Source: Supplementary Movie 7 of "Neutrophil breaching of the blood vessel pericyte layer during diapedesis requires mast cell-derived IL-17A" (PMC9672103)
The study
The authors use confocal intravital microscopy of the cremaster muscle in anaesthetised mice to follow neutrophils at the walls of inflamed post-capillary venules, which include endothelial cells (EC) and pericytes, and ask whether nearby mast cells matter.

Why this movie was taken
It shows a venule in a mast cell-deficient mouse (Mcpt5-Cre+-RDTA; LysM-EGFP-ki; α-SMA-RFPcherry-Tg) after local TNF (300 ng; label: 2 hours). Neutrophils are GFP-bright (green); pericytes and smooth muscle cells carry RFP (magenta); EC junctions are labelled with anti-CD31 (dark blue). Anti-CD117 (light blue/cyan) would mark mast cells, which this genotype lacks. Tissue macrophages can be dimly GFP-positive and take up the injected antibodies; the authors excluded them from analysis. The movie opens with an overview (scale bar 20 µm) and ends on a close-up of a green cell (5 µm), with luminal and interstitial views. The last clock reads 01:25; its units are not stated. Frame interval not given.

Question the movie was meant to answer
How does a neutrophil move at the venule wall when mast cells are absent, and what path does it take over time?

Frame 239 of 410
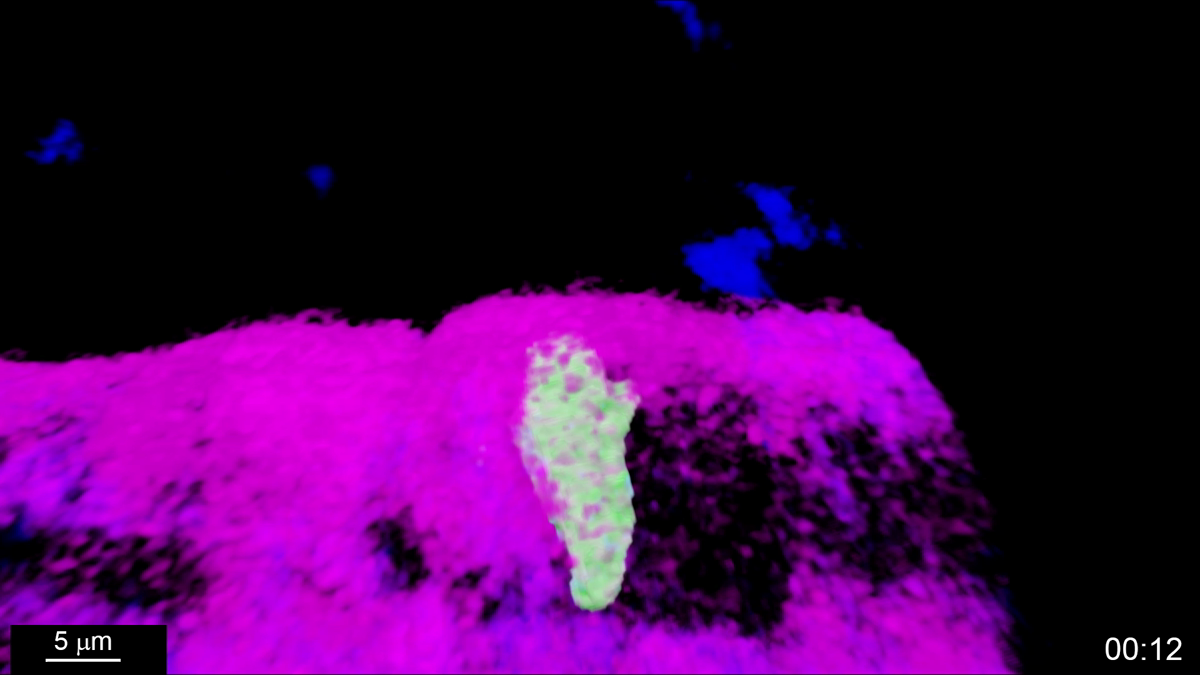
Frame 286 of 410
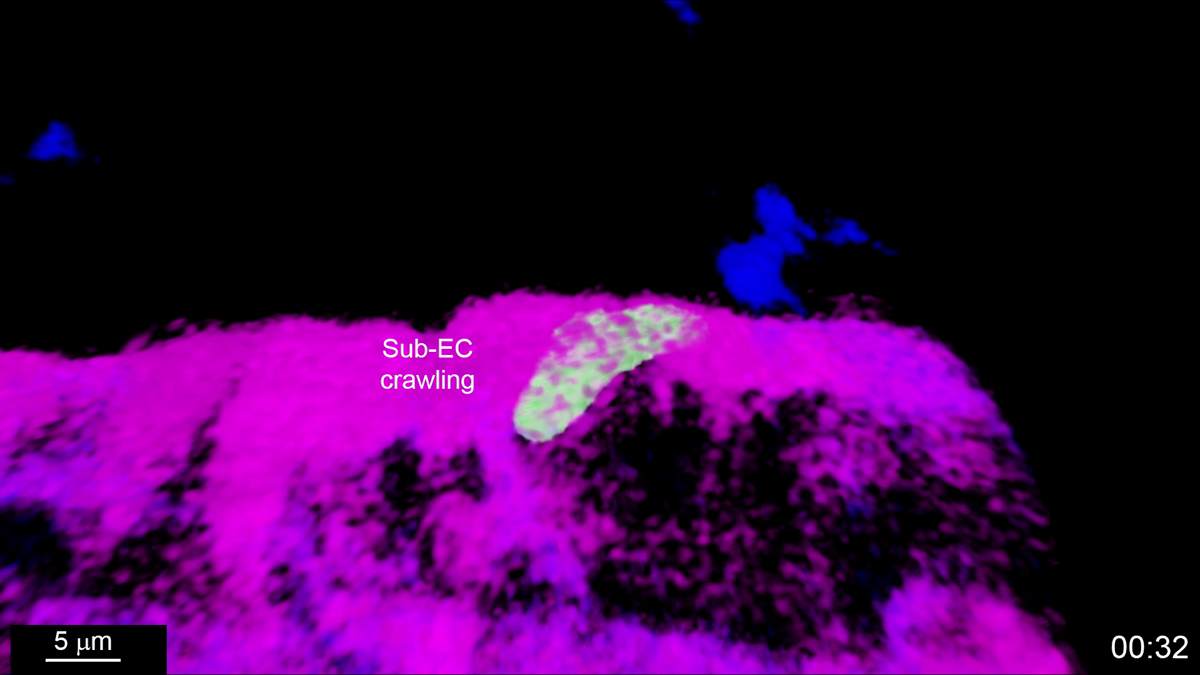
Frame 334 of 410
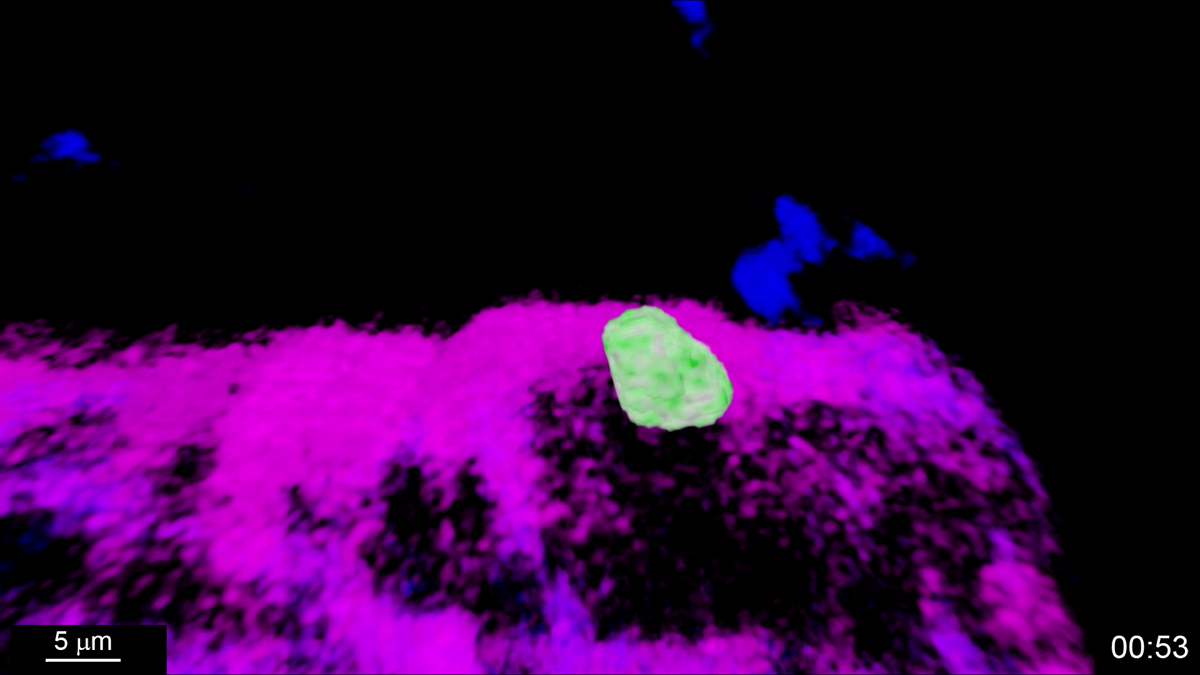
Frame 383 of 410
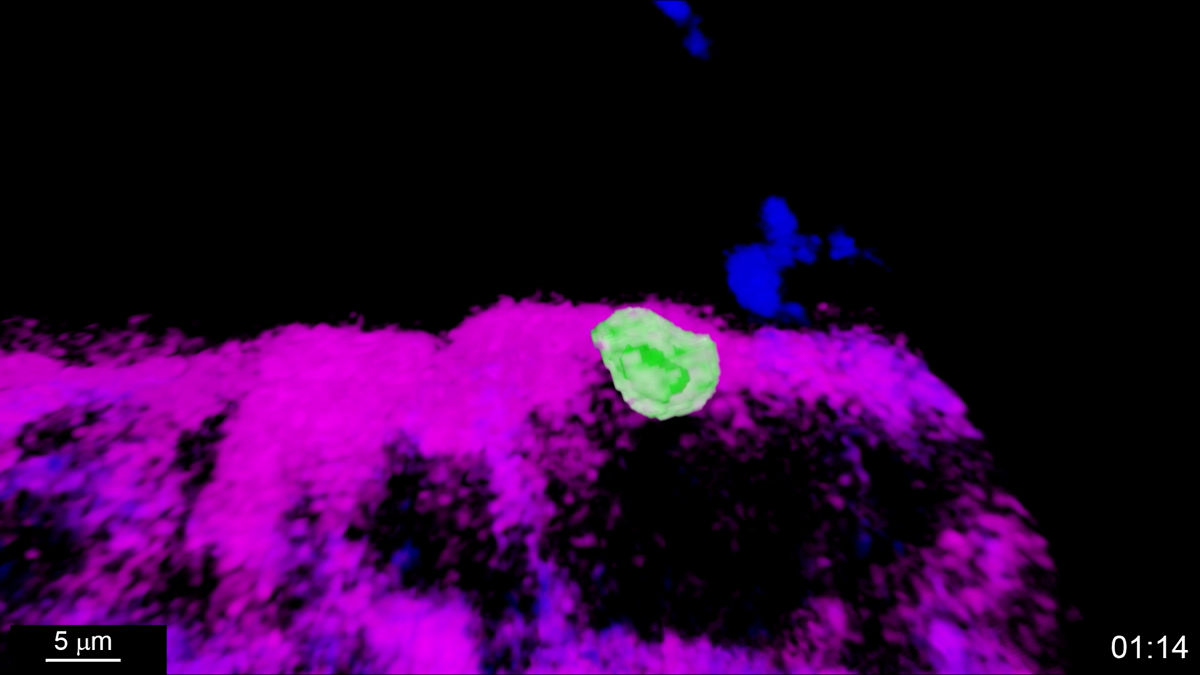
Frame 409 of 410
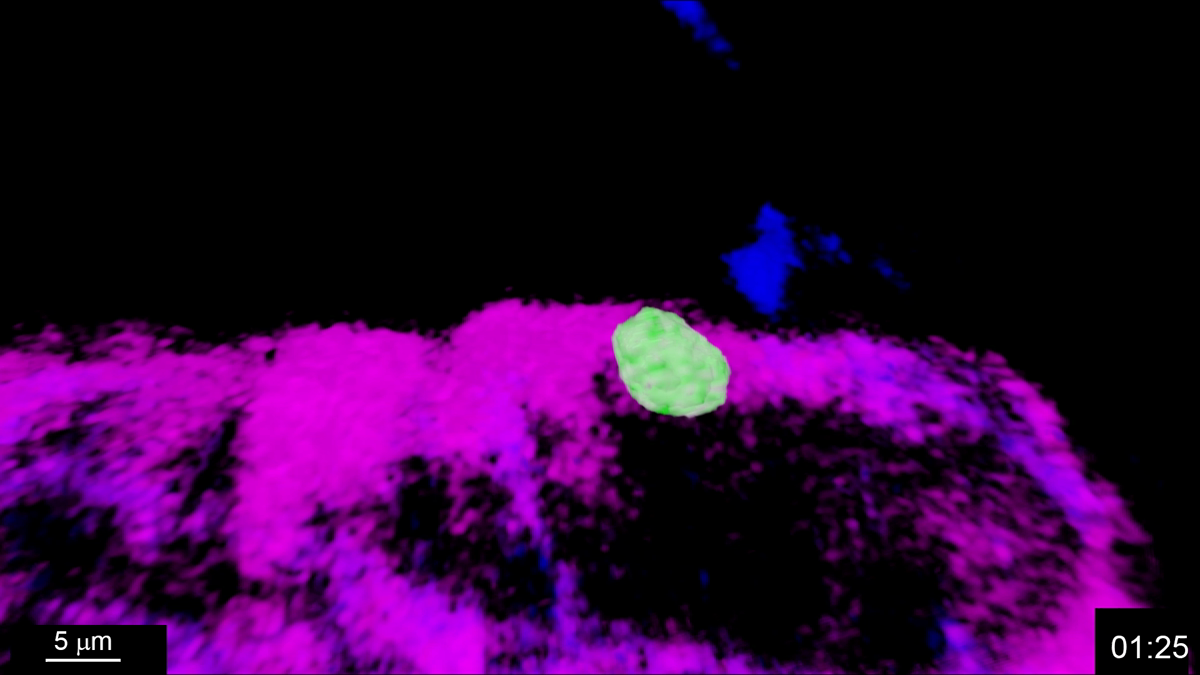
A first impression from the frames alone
The neutrophil crosses the endothelium, then rounds up and stalls for about 40 minutes at an apparently accessible pericyte border. Seen: after an elongated, polarised crawl (about 18 µm long at 00:12), the cell gathers into a compact body about 8 µm across by about 00:44. It stays there to 01:25 with no lasting front or tail and never rises clear of the pericyte outline. Its surface still dents and refills, so it does not look inert. Established: in other work, sub-endothelial neutrophils normally crawl along pericytes and leave through gaps, and CXCL1 blockade leaves most of them stationary. Inference: without mast cells the failing step may be sub-endothelial guidance or pericyte breaching, while adhesion and endothelial crossing still work. It is unusual that the cell stops beside a stretch with little pericyte label, so the missing element may be a directional cue and not an opening. One cell cannot establish this, and phototoxicity or poor cell fitness could look the same.

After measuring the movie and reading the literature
Neutrophil emerges through pericytes, then stays put
In a mouse without mast cells, one tracked white blood cell wanders beneath the vessel lining for about 39 minutes, emerges through the outer pericyte layer as a compact body and then hardly moves for about 40 minutes, which the authors' own movie caption already says in words.

No test here addresses cause: there is one tracked cell, no viability marker and no matched control for time spent at the wall after pericyte crossing. One depth test also came out partly against full exit. Within those limits, the stall is real but the first reader probably placed it on the wrong side of the pericytes.

The neutrophil crosses the endothelium at about 00:09-00:10, stretches to about 18.5 µm and meanders under the pericyte band. By 00:45 it is a compact ovoid, 8-10 by 5-7.5 µm. Until 01:25 it scatters by 0.41 µm relative to the pericytes (0.80 µm by a second landmark) against 1.5 µm before. Its outline still changes by about 9-11% per step, compared with 22% earlier.

Depth order is the key. During crawling, opaque pericyte signal hides about 0.2-0.63 of the cell; this falls to nearly zero between frames 307 and 316, and at frame 312 a clear lobe is joined to a veiled remainder. This is not just a move to a sparse patch. Pericyte signal earlier covered 0.95-1.00 of the upper half of the final footprint, and still covers 0.45-0.68 of the ring beside it, while none to 0.03 of the cell's upper half is masked. Movie 3 shows the same change at its labelled crossing.

Against complete exit, most of the surface keeps a pericyte tint, R about 150 against 12 in interstitial cells. The cell may be wedged in the gap.

The paper says what happened: the neutrophil 'undergoes TPM but remains stationary on the pericyte surface'. Fig. 2c times the crawl to TPM at 39 minutes, which agrees with removal of the 'Sub-EC crawling' label at 00:49. Fig. 2d-g already gives the sub-EC and crossing defects; Fig. 3 repeats them with anti-IL-17A. Fig. 1g includes a 40-minute crawl with mast cells present, so long crawling by one cell is not specific.

Dwell after crossing is not plotted in Figs. 1-3. In 0 of 5 other movies did I measure a matching stall: Movie 3 ends too soon, Movie 9's cell stays sub-endothelial, Movies 4 and 5 show departures, and Movies 4 and 6 also show lingering wall-side cells I did not track. CXCL1 blockade stalls cells before crossing; CD31 and GPR84 loss leave stretched cells. Only the duration and shape measured for this one cell are new.

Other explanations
(1) First reader's reading, a stall beneath the pericytes: for, residual tint and position mostly within the outline; against, lost masking with dense label alongside, crossing lobe, caption, Fig. 2c. About 10%. (2) Partial breach, body wedged in the gap: for, tint over 0.73-0.91 of the surface and the border position; against, caption and untinted Fig. 2c. About 30%. The remainder, 60%, is complete exit. Causes of the pause, all untested: (a) ordinary variation in dwell, independent of mast cells: for, wall-side compact cells also with mast cells (not tracked); about 40%. (b) missing mast cell-dependent cue: about 30%. (c) light damage or poor cell fitness: against, continuing shape change; no viability marker; about 15%. (d) failed rear detachment as in CD31- or GPR84-deficient cells: against, those are stretched with a trailing uropod, this one is compact; about 10%. Other causes, about 5%. Drift or surface smoothing as source of the immobility: under 5%, although the isosurface could hide thin protrusions.

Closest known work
Nearest: PMC9672103, the source (opened): same cell, same statement that it is stationary after TPM. Left as new: only the measured 40-min duration, scatter and shape after emergence for one cell. PMC6303217 (opened, passages): CXCL1 blockade leaves most sub-EC neutrophils stationary, one for 43 min before reverse TEM; same tissue and stimulus, but before pericyte crossing. PMC13694715 (opened, passages): GPR84 loss gives aborted or oscillating pericyte crossing and failed detachment; late failure too, but neutrophil-intrinsic with stretched uropods. PMC10431918 (opened, passages): CD31-deficient neutrophils remain on the outer wall because the uropod does not release; similar place, different cause. PMC3448630 and PMC8284598 (not opened, abstract openings): pericyte gaps and basement membrane weak regions; mast cell CXCL1 in aged venules.

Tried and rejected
Masking lost only because the cell moved to sparse pericyte label: rejected by the ring and footprint control (the footprint part depends on registration shifts of up to 45 px, the ring part does not). GFP bleed-through as source of the tint: rejected, interstitial cells in the same overview have R about 12, vessel-associated ones mostly 110-170. Tint as proof of complete exit: the test worked in Movie 3 (0.52 to 0.02) but came out against complete exit in Movie 7 (0.73-0.91 late). Drift as cause of the stall: rejected. Post-TPM dwell in Movies 4-6: not measured, cells crowded or selected.

